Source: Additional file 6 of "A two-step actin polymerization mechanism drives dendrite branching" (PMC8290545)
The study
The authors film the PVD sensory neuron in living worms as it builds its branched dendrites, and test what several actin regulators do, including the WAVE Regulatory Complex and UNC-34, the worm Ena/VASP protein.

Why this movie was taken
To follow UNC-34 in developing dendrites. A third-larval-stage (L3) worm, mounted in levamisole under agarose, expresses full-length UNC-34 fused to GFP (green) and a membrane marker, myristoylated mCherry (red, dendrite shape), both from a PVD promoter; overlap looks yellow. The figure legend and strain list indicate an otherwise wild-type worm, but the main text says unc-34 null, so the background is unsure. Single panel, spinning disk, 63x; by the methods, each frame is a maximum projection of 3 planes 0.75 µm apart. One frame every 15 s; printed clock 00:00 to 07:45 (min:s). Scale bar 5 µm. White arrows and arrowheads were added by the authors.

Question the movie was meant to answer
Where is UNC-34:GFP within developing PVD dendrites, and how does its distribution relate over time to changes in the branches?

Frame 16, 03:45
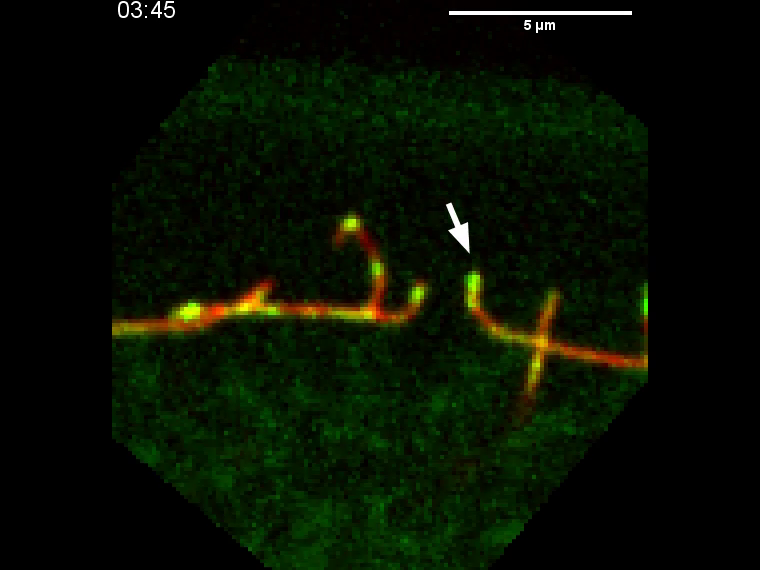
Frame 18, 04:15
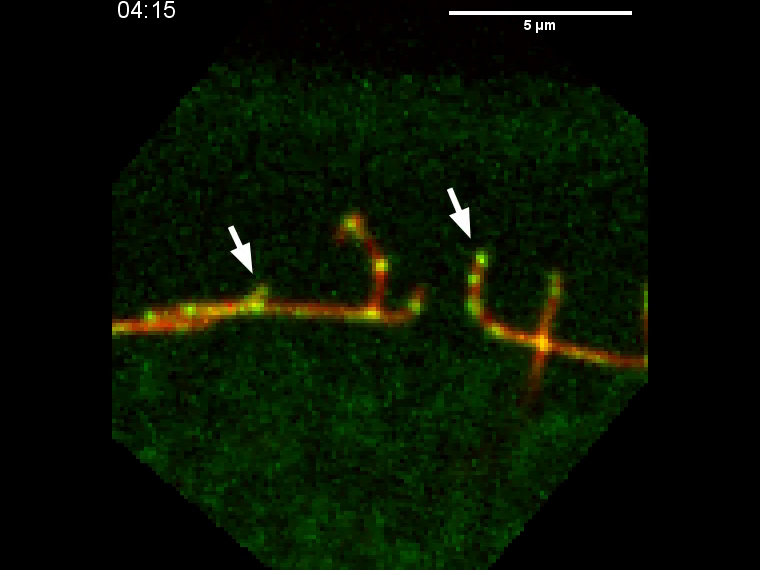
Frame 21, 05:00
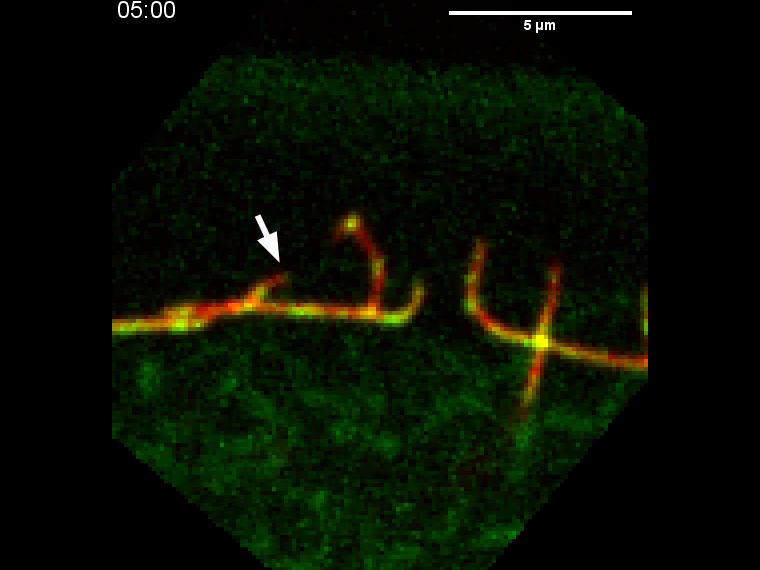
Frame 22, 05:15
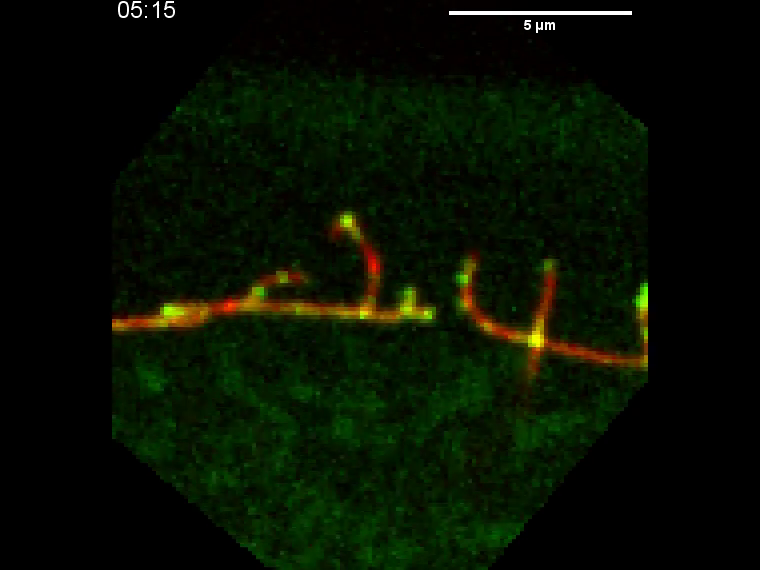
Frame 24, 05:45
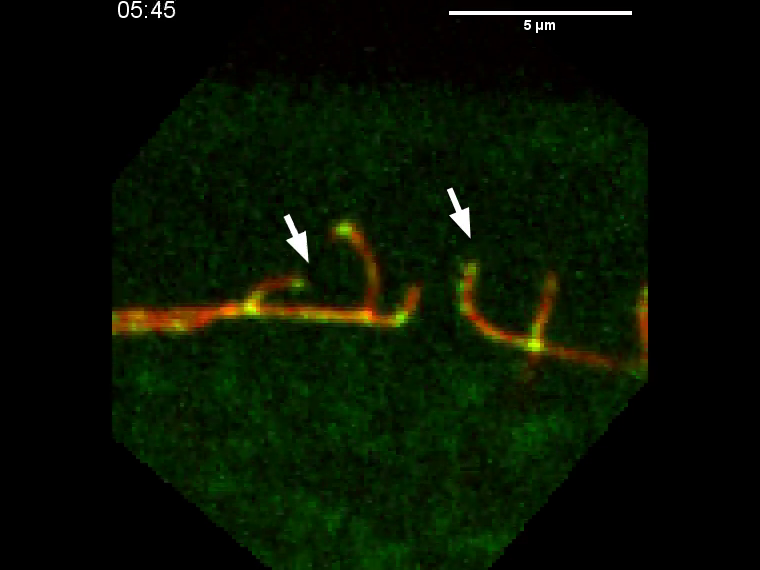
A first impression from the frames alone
The fastest extension leads with membrane while UNC-34 lags, then UNC-34 caps the tip as growth pauses. Seen: UNC-34 lines the stub at 04:45. The branch then gains about 1 µm by 05:15 with mostly membrane marker at its leading end, and UNC-34 appears at the tip at 05:30 when growth pauses. Known: Ena/VASP proteins commonly concentrate at advancing filopodial tips, so a tip poor in UNC-34 during the fastest growth is unexpected. Inference: UNC-34 may load filaments before a burst, push may come from another polymerase or from bundle sliding, or recruitment may simply lag. Tip movement between channel exposures could also hide tip UNC-34.

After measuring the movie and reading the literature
A sprouting branch briefly outruns its growth protein
In one sprouting worm dendrite the membrane shot forward about a micrometre while the actin-building protein UNC-34 stayed half a micrometre or more behind and reached the tip as growth stopped, but a neighbouring branch never showed this lag at the standard setting in its ten growth steps, so it is not a rule.

The decisive tests cannot be run here: both colours taken at once, and many bursts in many worms. What follows is five branches in one worm.

UNC-34, the worm Ena/VASP protein, lengthens actin filaments and is expected at advancing tips. The reader saw the left branch leap forward with membrane in front and UNC-34 arriving as it stopped. That is in the pixels. Membrane length goes 0.94, 1.34, 2.06, 2.05 µm in frames 20-23; the furthest green sits at 0.75, 0.60, 1.49, 2.03 µm. The lag holds at three thresholds. Each green image ends near where the membrane ended one frame before.

Exposing one colour after the other could mimic this if the tip jumped between exposures in two frames running. A fixed one-frame shift is excluded, because the hook branch takes the same odd shape in both colours in frame 22, but motion between exposures does occur elsewhere.

As a rule, the reading fails. A lag over 0.3 µm appears in 4 of 22 growth steps and 18 of 87 paused steps; bare tips in 4 of 22 and 25 of 87. The right branch has neither in 10 growth steps, and it advances in frames 16-18 with UNC-34 filling its front. Yet the left branch alone lags in 3 of 5 growth steps, in two bursts (frames 16 and 21-22), which is more than plain flicker suggests. With a looser threshold lag in growth rises to 9 of 22 against 24 of 83 in pauses. Branches therefore seem to differ, and the sample cannot say whether age, speed or chance is the reason.

The paper prints what appears to be this event in Fig. 5B: no green at the 2:00 tip, green at 2:30, arrows only on the green ones. It does not discuss it or plot tip signal against speed. Its model credits rapid extension to UNC-34 at tips but also has the WAVE complex cause pauses and recruit UNC-34 for the next extension. That could explain a cap at the pause; here the cap was followed by UNC-34 loss and retraction.

Frog growth cone filopodia already show extension without ENA enrichment, stalling with high VASP, and responding and non-responding filopodia side by side. In mouse dendritic filopodia EVL instead precedes protrusion, and still images found UNC-34 at every PVD 3° tip scored.

What is left as new is a worm dendrite example. Filament loading, another polymerase and bundle sliding are all untested.

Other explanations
1. Colours exposed one after the other while the tip moved (about 20%). For: exposure order not found in the paper; right branch shows red/green displacement or ghosting in frames 3, 23, 28. Against: at average speed it needs about 12 s or more of each 15 s; the right branch at 0.42-0.56 µm per step keeps green at the front; the hook has the same odd L shape in both colours in frame 22, excluding a one-frame shift. Abrupt jumps between exposures in two successive frames are not excluded. 
2. The source paper's own cycle (about 15%): WAVE complex recruited to the tip causes the pause, then recruits UNC-34 'to prime the actin networks for the next phase'. For: the cap arrives as growth stops and stays for frames 23-26. Against: next came UNC-34 loss and retraction, not another extension; no WAVE marker; and the paper credits rapid extension and tip elongation to UNC-34, which does not fit the bare tip in frame 21. 
3. A true recruitment lag, another polymerase or bundle sliding (about 10%). For: left branch 3 of 5. Against: right 0 of 10, pooled 4 of 22; frames 7 and 15 of the left branch; no marker here can separate these. 
4. Focus or detection failure: small. The stub is bright green in the same frame while the tip is dark.

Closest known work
Nearest: PMC5626553 (opened; passages), ENA and VASP in Xenopus growth cone filopodia. Same: a filopodium 'extending without ENA enrichment' (Fig. 5F); another 'stalling at elevated levels of VASP' with extension while VASP is reduced (Fig. 6D); only 14 of 46 (ENA) and 9 of 76 (VASP) respond positively, side by side in one growth cone. Left as new: one example in a worm dendrite in vivo, with the protein seen at the previous membrane edge twice running. 
PMC9998662 (opened): EVL at dendritic filopodia tips starts before protrusion; MENA at tips in only a subset. EVL speaks against a general lag. 
PMC11006392 (opened): cites Ena and VASP arriving before protrusion in a subset. 
PMC6605669 (opened): mCherry::UNC-34 at 33 of 33 PVD 3° tips in still images; this goes against bare tips being common, though for 3° branches and another tag. 
PMC3992947 (not opened; search abstract): Dia a faster, more processive elongator than Ena; untested here. 
PMC8290545: source.

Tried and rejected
Whole-movie channel shift from drift correlation: uninformative, green drift locks to pixel steps; hook shape used instead. First automatic left trace ran along the trunk and was discarded, redone with a trunk cut. Tip ratio against past or next step per branch: only cross branch with next step, rho 0.38, p = 0.03, uncorrected for 10 tests. Pooled shift tests null. Lag and bare-tip counts at three thresholds. Trace limits: hook frame 24 'growth' of 0.65 µm follows the L-shaped frames 22-23 and may be shape recovery; the cross and hook tips are short or dim. An earlier wording, that the lag was a single event, was too strong: left frame 16 also lags (0.36-0.43 µm).

